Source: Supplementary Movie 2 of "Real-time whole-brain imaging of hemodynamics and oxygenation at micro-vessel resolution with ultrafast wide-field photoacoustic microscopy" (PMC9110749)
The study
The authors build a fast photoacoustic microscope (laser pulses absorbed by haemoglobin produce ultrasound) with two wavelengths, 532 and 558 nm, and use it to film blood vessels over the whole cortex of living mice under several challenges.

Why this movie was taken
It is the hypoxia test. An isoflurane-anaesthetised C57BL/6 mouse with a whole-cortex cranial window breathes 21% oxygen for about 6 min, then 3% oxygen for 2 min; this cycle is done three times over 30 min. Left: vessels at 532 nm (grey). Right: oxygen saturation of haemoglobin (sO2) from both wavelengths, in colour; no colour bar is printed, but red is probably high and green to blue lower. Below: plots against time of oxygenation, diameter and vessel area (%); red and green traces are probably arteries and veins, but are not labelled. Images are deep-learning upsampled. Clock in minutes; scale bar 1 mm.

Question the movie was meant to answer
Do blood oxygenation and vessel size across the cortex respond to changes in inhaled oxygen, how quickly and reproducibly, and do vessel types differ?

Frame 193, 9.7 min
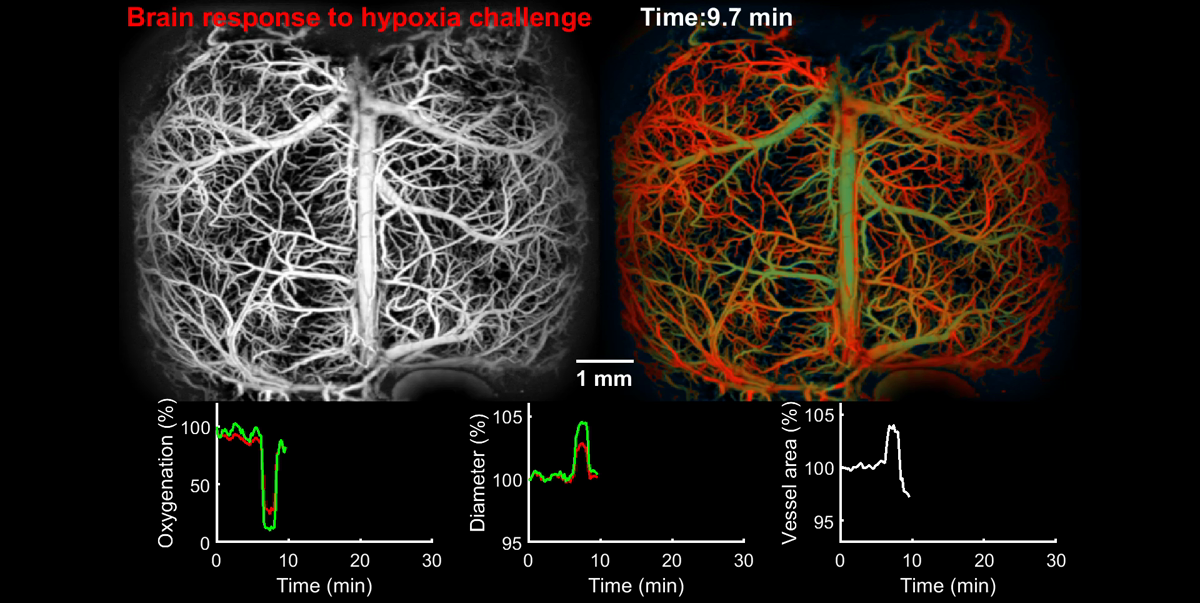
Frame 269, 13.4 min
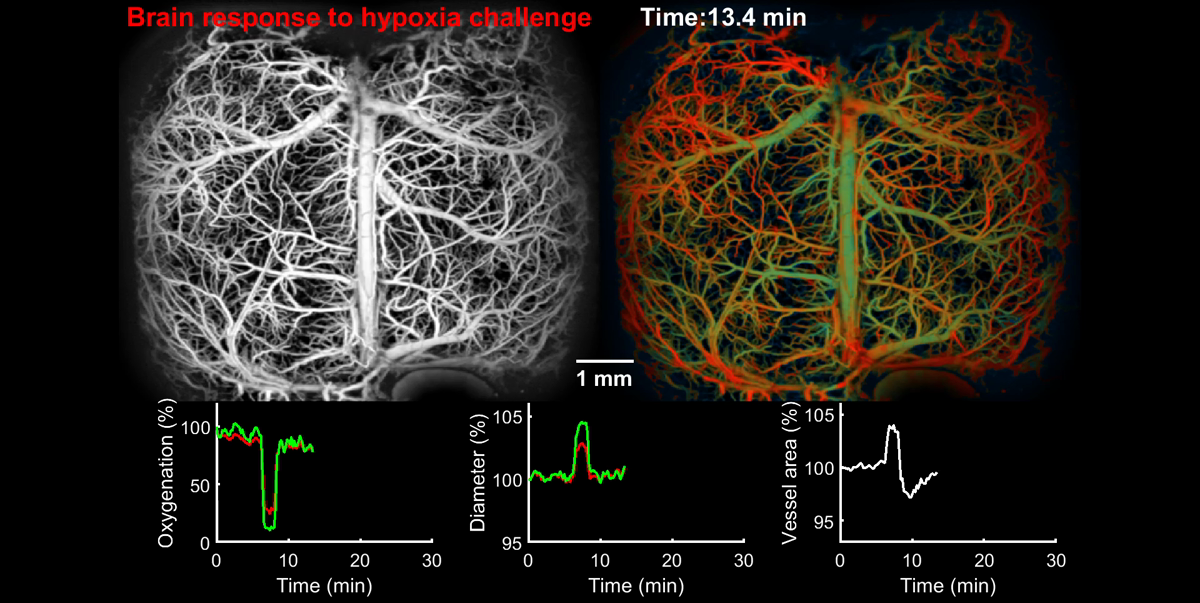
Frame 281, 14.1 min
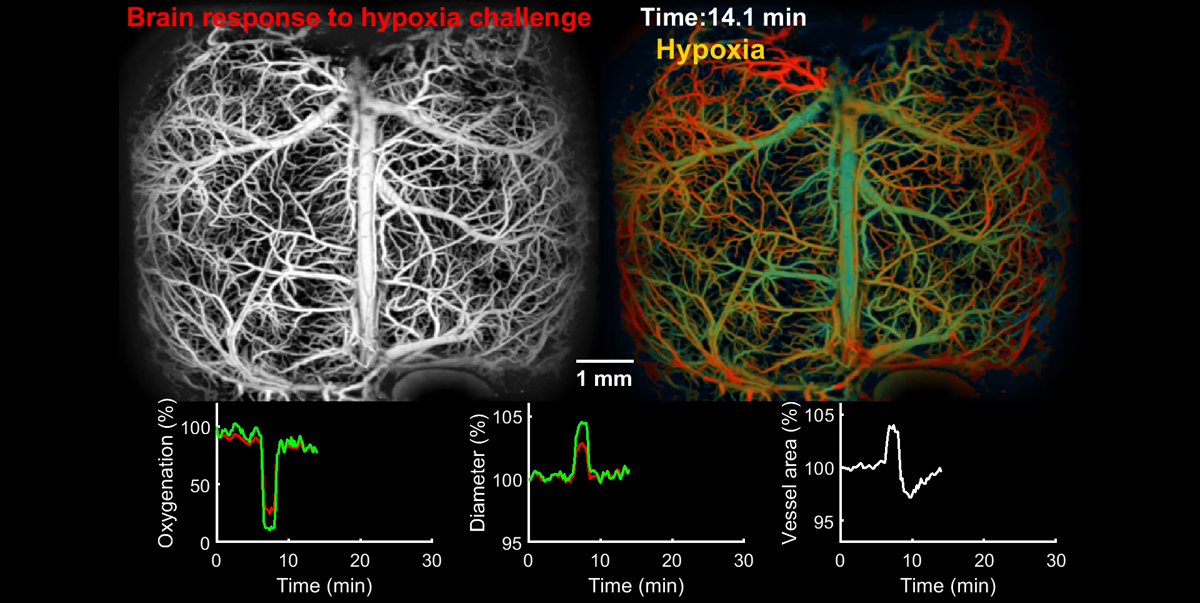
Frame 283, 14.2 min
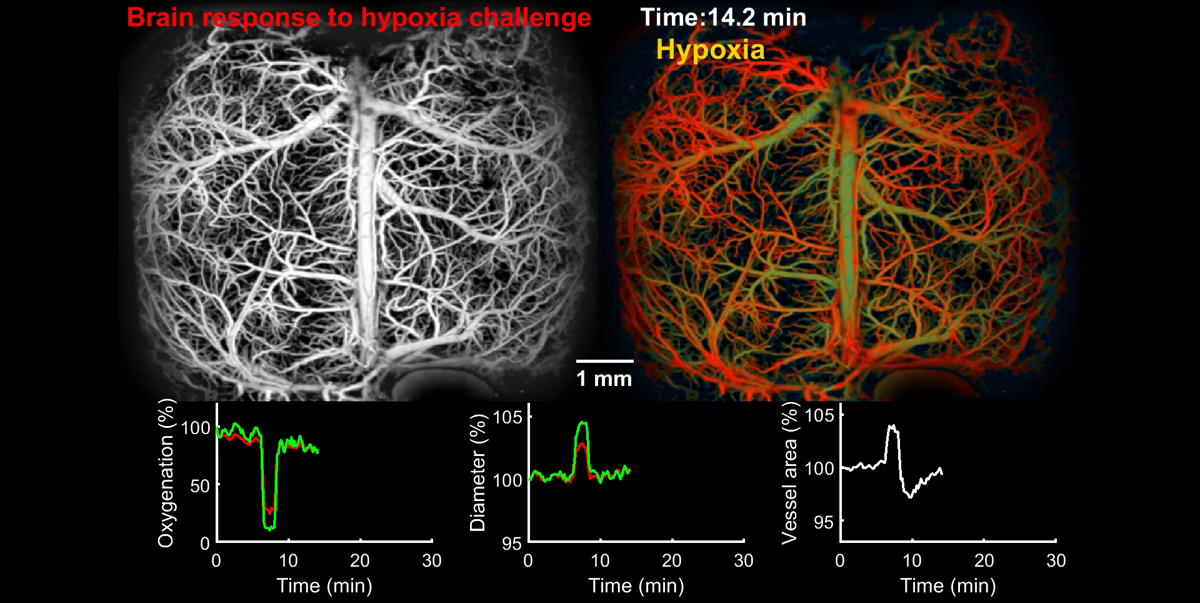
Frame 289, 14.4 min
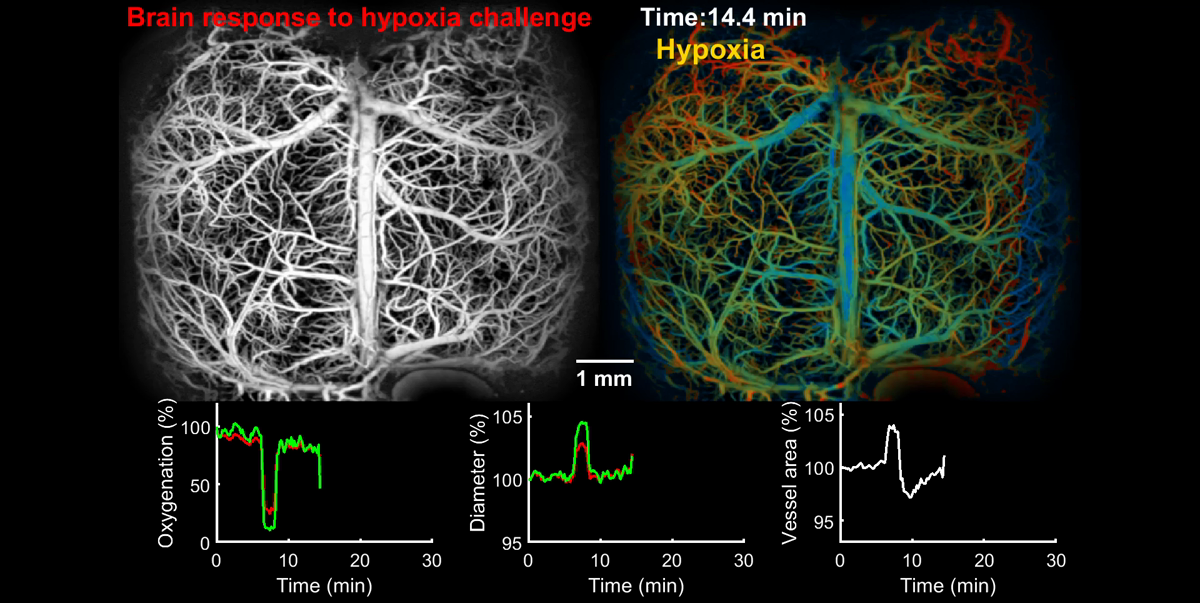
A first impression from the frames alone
One local branch cluster becomes progressively resistant to desaturation over the cycles. Seen: this cluster looks depleted in the first plateau (7.7 min). From about 9.7 min it stands out as highly saturated, stays so during the general dip at 14.1 min, and is the first to recover at 16.3 min. In the third challenge parts of it remain well saturated at 22.4, 22.9 and 23.8 min, when nearly all other vessels are at the map's floor. Inference: a local supply may have changed (a collateral or dural arterial input, local hyperaemia, or oxygen entering at the window edge). A local drift in the two-wavelength ratio, for instance through a focus shift or bleeding, is a strong alternative.

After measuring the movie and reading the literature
Oxygen-resistant vessel patch is probably a measuring artefact
In one mouse a small patch of brain vessels at the window edge seems to keep its oxygen in the third of three low-oxygen challenges, but the patch switches within seconds and colours only the middle of one vessel red, so it is probably a measuring error, although the second-wavelength data that would prove this are not available.

Did a small group of vessels at the front of the cranial window become able to keep its oxygen when a mouse repeatedly breathed 3% oxygen? The deciding test, the 558 nm signal, cannot be run: only 532 nm and the colour map are shown. What follows is from one patch in one mouse.

The residual is in the pixels, in one of three challenges. In the third, the cluster keeps an index of 0.27 while neighbours and the mirror region sit at 0.01. Of equally bright pixels, 36% of 322 stay above 0.3, against none of 18,015 elsewhere. The patch also leads recovery at 16.3 min by 1-3 frames.

It is not progressive. The first two plateaux are alike (0.05 and 0.04). Three abrupt steps in the 532 nm image, at frames 190, 287 and 325, share one spatial pattern (r = -0.82 and 0.80 with the first). The second challenge, normal in colour, falls between the upward and the next downward step.

Two findings favour a measuring error. First, the red pixels of the third challenge have the same 532 nm signal in all three challenges (157.2, 157.3, 156.8), and one continuous vessel is blue, red, then blue again. Mixed segments number 1 of 6 in the patch and 0 of 227 elsewhere. Steady flow in one vessel should not give that. Second, the effect depends mainly on distance from the margin (0.24 per 10 rows), and at the first step vein-like pixels rise too (0.59 to 0.83, n = 107).

Several measurements speak the other way. The residual is mostly artery-like (0.38, against 0.01 in vein-like pixels), partly even within rows. During the third challenge the patch's 532 nm ratio was back at baseline (0.999) and its contrast hardly raised (3%). A further step at 277 had no colour effect. Two steps coincide with gas changes, when other areas change too, and steps of at least 5% occur in 65 of 253 boxes. A real supply change is therefore kept at about 8%.

The cause is untested. The 300 ns pulse gap limits usable depth to about 0.45 mm, and the pipeline includes non-rigid stabilisation. Tissue moving in depth, or processing that treats the wavelengths differently, would each do.

A resembling jump occurs in one of two other whole-brain movies, in a blood-filled patch after SNP (0.04 to 0.54, no 532 nm step). It may not share the cause. Figs 3c and 4c-d print these red patches without comment.

The finding is probably an artefact (about 85%), useful as a caution about local red at the margin of these maps.

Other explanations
(a) Real local supply change, collateral or dural input, about 8%. For: residual favours artery-like pixels (0.38 against 0.01); recovery leads by 1-3 frames at 16.3 min. Against: H2 is normal although the cluster was already raised from 9.5 min; 1 of 6 segments is red and blue at once. Needed test, not available: 558 nm and flow.
(b) Oxygen entering at the window edge, about 3%. For: gradient from the margin. Against: it should not disappear in H2.
(c) Bleeding at the edge, about 4%. For: the SNP patch looks blood-filled; bleeding sites were sealed with wax. Against: no new shape or 532 rise in this patch.
(d) Processing of the two wavelengths (min/max renormalisation, upsampling, non-rigid stabilisation), about 30%, within the artefact total. For: the pipeline has such steps. Against: no lateral shift in 532 nm; 558 nm not seen.
(e) Low signal read as red, not sole cause. For: dim pixels elsewhere are red in H1 (27% at 532 of 40-70), and the non-blood ring is always red (0.89-0.95). Against: patch pixels of brightness 130-255 are affected in H3 only.

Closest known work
PMC9110749 (source, opened in part): same data; discusses pulse gap, depth of focus and possible heating bias, not this patch.
PMC12980567 (opened, passages only): the nearest other paper; lists breathing, frame misalignment and laser energy changes as sources of photoacoustic sO2 error. Same class of error; a local, reversible patch is not in the passages read.
PMC12173086 (opened, passages only): regional difference in saturation loss under hypoxia in human retina (peripheral venules spared). Differs in organ and in vessel class: here the residual is artery-like.
PMC7289453 and PMC7318612: search listings only, not opened.
What is left as new: only one documented example of a local false-looking sO2 patch in this data set; no new biology.

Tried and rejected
Progressive trend: rejected, 0.05, 0.04, 0.27. My first claim that the effect ignores vessel identity: withdrawn; true at the first step (vein-like pixels rise), false for the H3 residual (mostly artery-like). My first claim that step size marks the patch out: narrowed (65 of 253 boxes reach 5%). My claim of a clean on/off state with low 532: narrowed, since in H3 532 was at baseline and the step at 277 had no colour effect. Lateral 532 misregistration: at most 0.04 px. Display clipping of 532: about 1% of patch pixels. Repeated frames: 7 near-identical neighbours, not matched to the step frames. The overlay word 'Hypoxia' (x up to 765, y 40-62) was avoided in the ROI, segments and profile; the larger step mask overlaps it, so its H3 value of 0.45 is not used. Index clips at both ends, so small changes near red or blue are hidden.

